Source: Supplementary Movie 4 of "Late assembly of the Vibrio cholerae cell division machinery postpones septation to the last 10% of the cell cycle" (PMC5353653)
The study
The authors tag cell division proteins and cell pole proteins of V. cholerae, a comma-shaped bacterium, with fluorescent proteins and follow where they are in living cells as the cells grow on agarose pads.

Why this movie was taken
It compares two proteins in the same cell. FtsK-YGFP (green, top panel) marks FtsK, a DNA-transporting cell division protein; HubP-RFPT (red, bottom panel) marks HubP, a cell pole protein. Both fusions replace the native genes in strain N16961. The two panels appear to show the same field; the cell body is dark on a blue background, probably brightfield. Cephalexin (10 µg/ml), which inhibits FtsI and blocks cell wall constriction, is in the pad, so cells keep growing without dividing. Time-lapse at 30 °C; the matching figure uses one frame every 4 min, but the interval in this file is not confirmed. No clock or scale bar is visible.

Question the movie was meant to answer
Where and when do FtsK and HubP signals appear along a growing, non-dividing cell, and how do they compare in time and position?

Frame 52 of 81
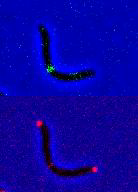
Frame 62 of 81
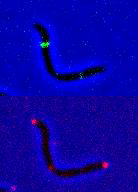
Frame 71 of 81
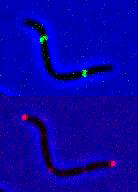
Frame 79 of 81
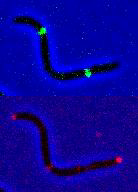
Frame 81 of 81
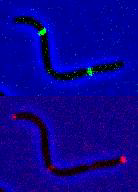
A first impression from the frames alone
FtsK abandons the blocked midcell site and moves to quarter sites instead of adding bands. Seen: the single midcell FtsK band weakens in 52-53, is nearly gone by 55, and a full-width band replaces it in the old-pole half. FtsK does not return to the bend through 81. Total FtsK changes little during the switch, so much of the same pool is probably reused. Established: FtsK localisation depends on FtsZ and cephalexin acts downstream, so a blocked site could in principle persist. Inference: the stalled divisome has a limited lifetime, or new sites between newly segregated chromosomes outcompete it.

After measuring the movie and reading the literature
FtsK leaves some blocked division sites
In two of three filmed cholera bacteria kept from dividing by a drug, the division protein FtsK left the stalled middle site within minutes and gathered at two new sites, while a pole protein in one cell and a cell-wall marker in the other stayed behind; the third cell, which made extra FtsZ, kept FtsK at all three sites.

Cephalexin lets V. cholerae build division machinery but blocks constriction. What happens to the stalled site when the next sites are due?

In Movie 4 the observation holds. FtsK sits at midcell from frame 4 to 54, falls to background in frames 52-55, and appears at the old-pole quarter site in frames 53-56; both bands are visible in frame 54. From frame 57 midcell matches the empty arms (396+-56 against 322-413) while quarter bands are plain. The new-pole site follows more slowly. Focus is steady. An earlier lapse, frames 43-44, was reversed.

Across filmed cells the count is 2 of 3. Movie 3 repeats it at frames 38-43. Movie 2 does not: quarter bands are added and midcell FtsK halves but remains a band for 60 minutes. Supplementary Fig. 2b also shows a filament with three FtsK bands. So 'moves instead of adding' is not a rule, and the first reader's own refutation test is met by Movie 2.

Why is inferred. Movie 2 is the only movie with FtsZ and FtsK labelled. There midcell FtsZ falls from frame 21, after which midcell FtsK falls from frame 23, which suits FtsK following FtsZ; but a rebound of FtsZ at frame 29 is not matched by FtsK. That cell makes extra FtsZ, yet strain background and arabinose differ too. FtsZ is unlabelled in the two switching cells. I give redistribution with FtsZ about 50%. Ageing of the stalled site, and a leaky block that nearly closes the septum, remain open at about 20% each; brightfield narrowing relaxes in Movie 3 but not in Movie 4 and the overlay bleeds between channels. Whether the same molecules move is untested.

The old site keeps a mark: HubP rises from frame 50 and is still there at 81 in Movie 4, and SPOR stays at midcell in Movie 3, one cell each. What that mark does is unknown.

The source paper prints the end state in Fig. 5c,d and the contrary case in Fig. 3c, but the text read speaks only of arrivals; Fig. 6 models normal division. Ring abandonment in E. coli filaments is known (PMC9233674), as is loss of stalled rings in B. subtilis (PMC5108771). This is a new case of a known kind. The deciding experiment is FtsZ at native level imaged with FtsK and HubP in many filaments, plus an FtsZ titration.

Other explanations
1. Fixed lifetime of a stalled divisome, independent of new sites. For: transient dispersal at frames 43-44 before new bands exist; HubP rises from frame 50, before FtsK falls. Against: loss coincides with quarter-band growth in 2 of 2 switching cells; the Movie 2 cell keeps midcell FtsK. About 20%.

2. Leaky cephalexin: the midcell septum nearly closes and FtsK leaves. For: SPOR (Movie 3) and HubP (Movie 4) stay there; in Movie 4 midcell stays optically narrow after FtsK goes (3.9 against about 5.3 px); the authors allow that cephalexin may not fully stop FtsI. Against: in Movie 3 the notch relaxes (SPOR panel, 4.0 to 5.25 px); untreated cells keep FtsK at the new pole until 75% of the cycle. Width is weak evidence: colour bleeds into blue (53 to 110 units) and the cell bends there. About 20%.

3. Focus or display artefact. Against: over 24 frames, steady brightfield sharpness, sharp quarter bands, midcell HubP visible, seen in a second cell. Only brightfield stacks are described, so a faint out-of-focus or sub-threshold residue is not excluded. Under 5%.

4. Same FtsK molecules moved: needs photobleaching or photoconversion; not testable. The 26% dip fits reuse or turnover.

5. Nucleoid segregation drives the switch: DNA is not labelled; not testable.

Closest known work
Nearest: PMC9233674 (opened). In uropathogenic E. coli filaments FtsZ rings reposition or disassemble without dividing; it says antibiotic-induced filaments behave alike, citing Wehrens 2018 (not opened). Same: a ring is abandoned without division. Differs: FtsZ not FtsK, species, no wall or pole mark left behind.

PMC5353653 (source, opened): prints the end state (Fig. 5c,d) without comment, and the contrary case (Fig. 3c).

PMC5108771 (opened): B. subtilis Z-rings disassemble after prolonged loss of late division proteins. Same: limited life of a stalled ring. Differs: depletion, Gram-positive, no handover to new sites.

PMC6269477 (opened, a check, passages): E. coli with PBP3 blocked by aztreonam has FtsN, ZipA and FtsZ at potential sites. Differs: passages say nothing on old sites vacated.

PMC5061873 (opened, a check, abstract only matched): division sites in FtsZ-deprived E. coli are not annihilated. Differs: FtsZ removed.

PMC9426451 (opened): no match for cephalexin or aztreonam.

Pogliano 1997 (FtsI inactivation and FtsZ rings) was not found in the search and not read; it may hold closer data.

Left as new: in V. cholerae, timing of FtsK loss with HubP or SPOR kept (1 cell each).

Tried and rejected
Rejected: focus loss, cuts and duplicates. Brightfield narrowing as proof of septation: too weak (bleed into blue; bend at midcell; Movies 3 and 4 disagree). Movie 2 segmentation was wrong in some frames of checks and was redone in a check, where panel lengths agree and growth is smooth; a check numbers are used. A second cell in Movie 3 is cut by the right edge and was not counted. Lengths were not compared across movies, as pixel scales are not confirmed equal. Not possible here: FtsZ level alone, photobleaching, fluorescence z-stack, DNA position.

